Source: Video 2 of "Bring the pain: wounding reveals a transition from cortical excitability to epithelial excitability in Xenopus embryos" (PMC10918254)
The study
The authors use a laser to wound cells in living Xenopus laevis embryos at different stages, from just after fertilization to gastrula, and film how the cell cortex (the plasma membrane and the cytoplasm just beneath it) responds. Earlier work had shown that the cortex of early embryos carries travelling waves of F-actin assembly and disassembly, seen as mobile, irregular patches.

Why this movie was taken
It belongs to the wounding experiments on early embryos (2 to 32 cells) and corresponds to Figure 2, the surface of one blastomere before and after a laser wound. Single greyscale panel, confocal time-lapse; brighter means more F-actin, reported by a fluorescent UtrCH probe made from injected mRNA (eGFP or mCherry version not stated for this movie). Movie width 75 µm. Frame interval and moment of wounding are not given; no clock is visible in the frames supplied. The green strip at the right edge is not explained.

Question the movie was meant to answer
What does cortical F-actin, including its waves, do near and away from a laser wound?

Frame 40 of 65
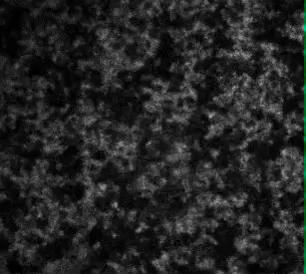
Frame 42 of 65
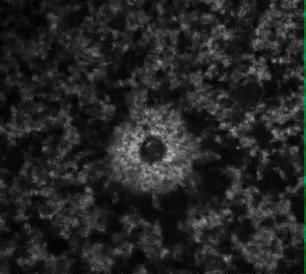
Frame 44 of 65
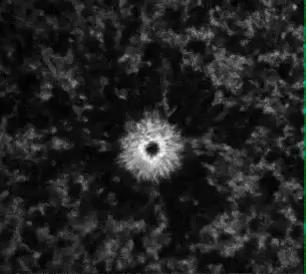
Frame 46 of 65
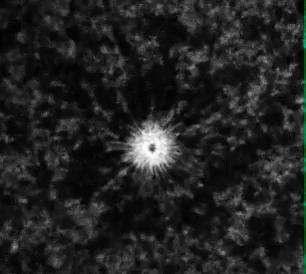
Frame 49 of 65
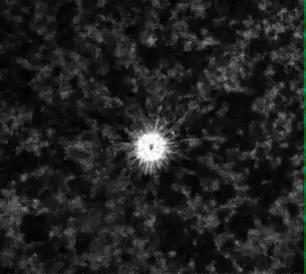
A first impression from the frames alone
F-actin patches near the wound stop cycling and are carried inward as passive material. Seen: between frames 43 and 44, a step in which unwounded cortex would exchange most of its pattern, patches near the wound keep their shapes while sliding about 2 µm inward. Patches farther out still rearrange. The background describes mobile waves, and this is a switch from cycling to stalled cortex with a limited reach. Inference: loss of both assembly and disassembly suggests that Rho cycling is off and existing filaments are stabilised, perhaps by tension. Simple displacement of waves would leave patches turning over as they moved.

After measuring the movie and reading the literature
Actin patches near wounds slide but also fade
At one laser wound in a frog embryo, nearby actin patches are carried inward as reported, but once that motion is subtracted most of the cortex outside the wound collar rearranges as fast as before wounding and loses actin, so a general "freezing" is not what the pixels show.

What could not be tested comes first: Rho activity, actin turnover and myosin were not imaged or blocked, and there is one clean wound plus one beside a junction. The second did not clearly repeat the actin loss described below.

Early frog embryos carry restless patches of cortical actin. The first reader saw patches near a laser wound keep their shapes while sliding inward, and inferred that assembly and disassembly had both stopped. The paper states the same as its first conclusion and in the Movie 2 legend [3,7].

Movie 2 is a crop of Movie 3 [15], exported as blended, unevenly sampled frames [19]; some neighbouring frames look alike for that reason. Step 43 to 44 is a genuine two-frame step, about 20 s. I measured on Movie 3. The legends give conflicting scales for the same pixels, so micrometres are uncertain.

The slide is real at 2 of 2 wounds [26,31], about 2 um per such step beside the collar at wound 1 and declining gradually outward. The shape-keeping is not special. Following the moving cortex at wound 1, pattern correlation at 12-22 um is 0.42-0.63, against 0.52-0.59 in the same places before wounding and 0.52-0.55 far away. A frozen pattern carried by the measured flow scores 0.86-0.98 [27], and one that also fades at about the observed rate still scores 0.85-0.97 [39]. This meets the reader's own refutation condition. By sector, 2 of 12 exceed the usual pre-wound range and none reaches 0.8 [40], so a few streaks may look frozen, as in Fig 2B' [25]. At wound 2, one sector of five does reach 0.8 in several windows [40].

Persistence does rise in material becoming the collar, within about 10 um, and modestly later at 14-19 um; some longer-lag values are also raised, far below the frozen control [27].

What changes at wound 1 is gain versus loss. At 15-19 um dark cortex rarely becomes bright (0.03-0.11, from 0.24-0.38) and bright cortex darkens more (0.63-0.82, from 0.21-0.41); density falls to 0.60-0.69 in 30 s with little area change [30,35]. It falls in 11 of 12 sectors, though only 3-5 are individually beyond pre-wound variation [40]. The loss survives scaling the flow and is not blur [38]. Nearer the collar, density later rises [35]. At wound 2 new patches are scarce, but density stays within its pre-wound range and first rises near the collar [38,40].

The best reading, inferred for one wound, is that assembly falls while disassembly continues. Phase reset, depletion by the collar, or fluctuation could look similar. The nearest precedent opened is calcium-driven cortical actin loss in mammalian cells [34]; the source cites calcium and INF2 to explain freezing [3,37].

This is a caution about a published claim, not an overturning of it.

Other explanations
1. True freezing plus passive transport (first reader, source). For: inward streaks in Fig 2B' [25], persistent nascent collar [27], single persistent sectors at both wounds [40]. Against: mean flow-corrected persistence equals pre-wound and far cortex; density not conserved; frozen and frozen-fading controls score far higher [27,35,39]. 0.12 as a general state; local frozen streaks remain possible.
2. Phase reset: the wound puts nearby oscillators into a shared trough. For: recovery on the order of a wave period (Fig 1C about 1.5-2 min [33]). Against: no clear synchronous rebound. 0.2.
3. Depletion by the growing collar. For: loss adjoins a brightening collar. Not separable; may be the cause of the preferred reading.
4. Defocus. Against: texture not blurred [38]. 0.05.
5. Shared data between exported frames. Explains likeness of pairs 42/43 and 45/46 [5,19], not 43>44.
6. Flow-tracking error. Against: lag-1 match after correction 0.80-0.89 vs 0.85 pre-wound at most annuli and times (lowest 0.78) [26]; scaling flow does not restore density [38]. 0.05.
7. Chance fluctuation of a noisy wave field. For: pre-wound sector density spans down to 0.44 and wound 2 falls inside its own range [40]. Against: ordered outward spread and recovery at wound 1 [38]. 0.1.

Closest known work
PMC10918254 (source, passages opened): the same inward transport and lack of new waves; states freezing. Left as new: only the measurement that patch persistence outside the collar is not raised after flow correction, and that actin is lost in moving cortex at 1 of 2 wounds. PMC5140269 (CaAR, passages opened [34]): calcium influx, including by laser ablation, transiently disassembles cortical actin with assembly at the ER and organelle freezing in mammalian cells; similar transient cortical loss, but no excitable waves or wound-centred halo in the passages read. PMC9206115 and PMC4905281 (not opened, abstracts [16]): Rho/F-actin waves, no wounds. PMC9564287 (not opened, abstract [29]): wound actin assembled independently of flow in Dictyostelium. Mandato and Bement 2001, only as cited in the source [23]: clearing of inert oocyte cortex by flow.

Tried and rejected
Block matching on Movie 2 [11]: frames are blends and best match is biased upward. One radial shift per annulus [22]: mostly near pre-wound, but cannot follow angular variation. Dense flow with contrast normalisation [26] suggested persistence at 40-56 px (lag 3 up to 0.50); after removing radial means and material ending in the collar, the strong signal was left only in nascent collar material [27]. Freezing before flow (m3 19>21, 20>22): no rise outside about 42 px [27]. Fading as a mask for freezing: rejected by the frozen-fading control [39]. Wound 2 as a repeat of the loss: withdrawn after its full pre-wound range was measured [40]. Absolute distances: unresolved because the movie legends conflict.

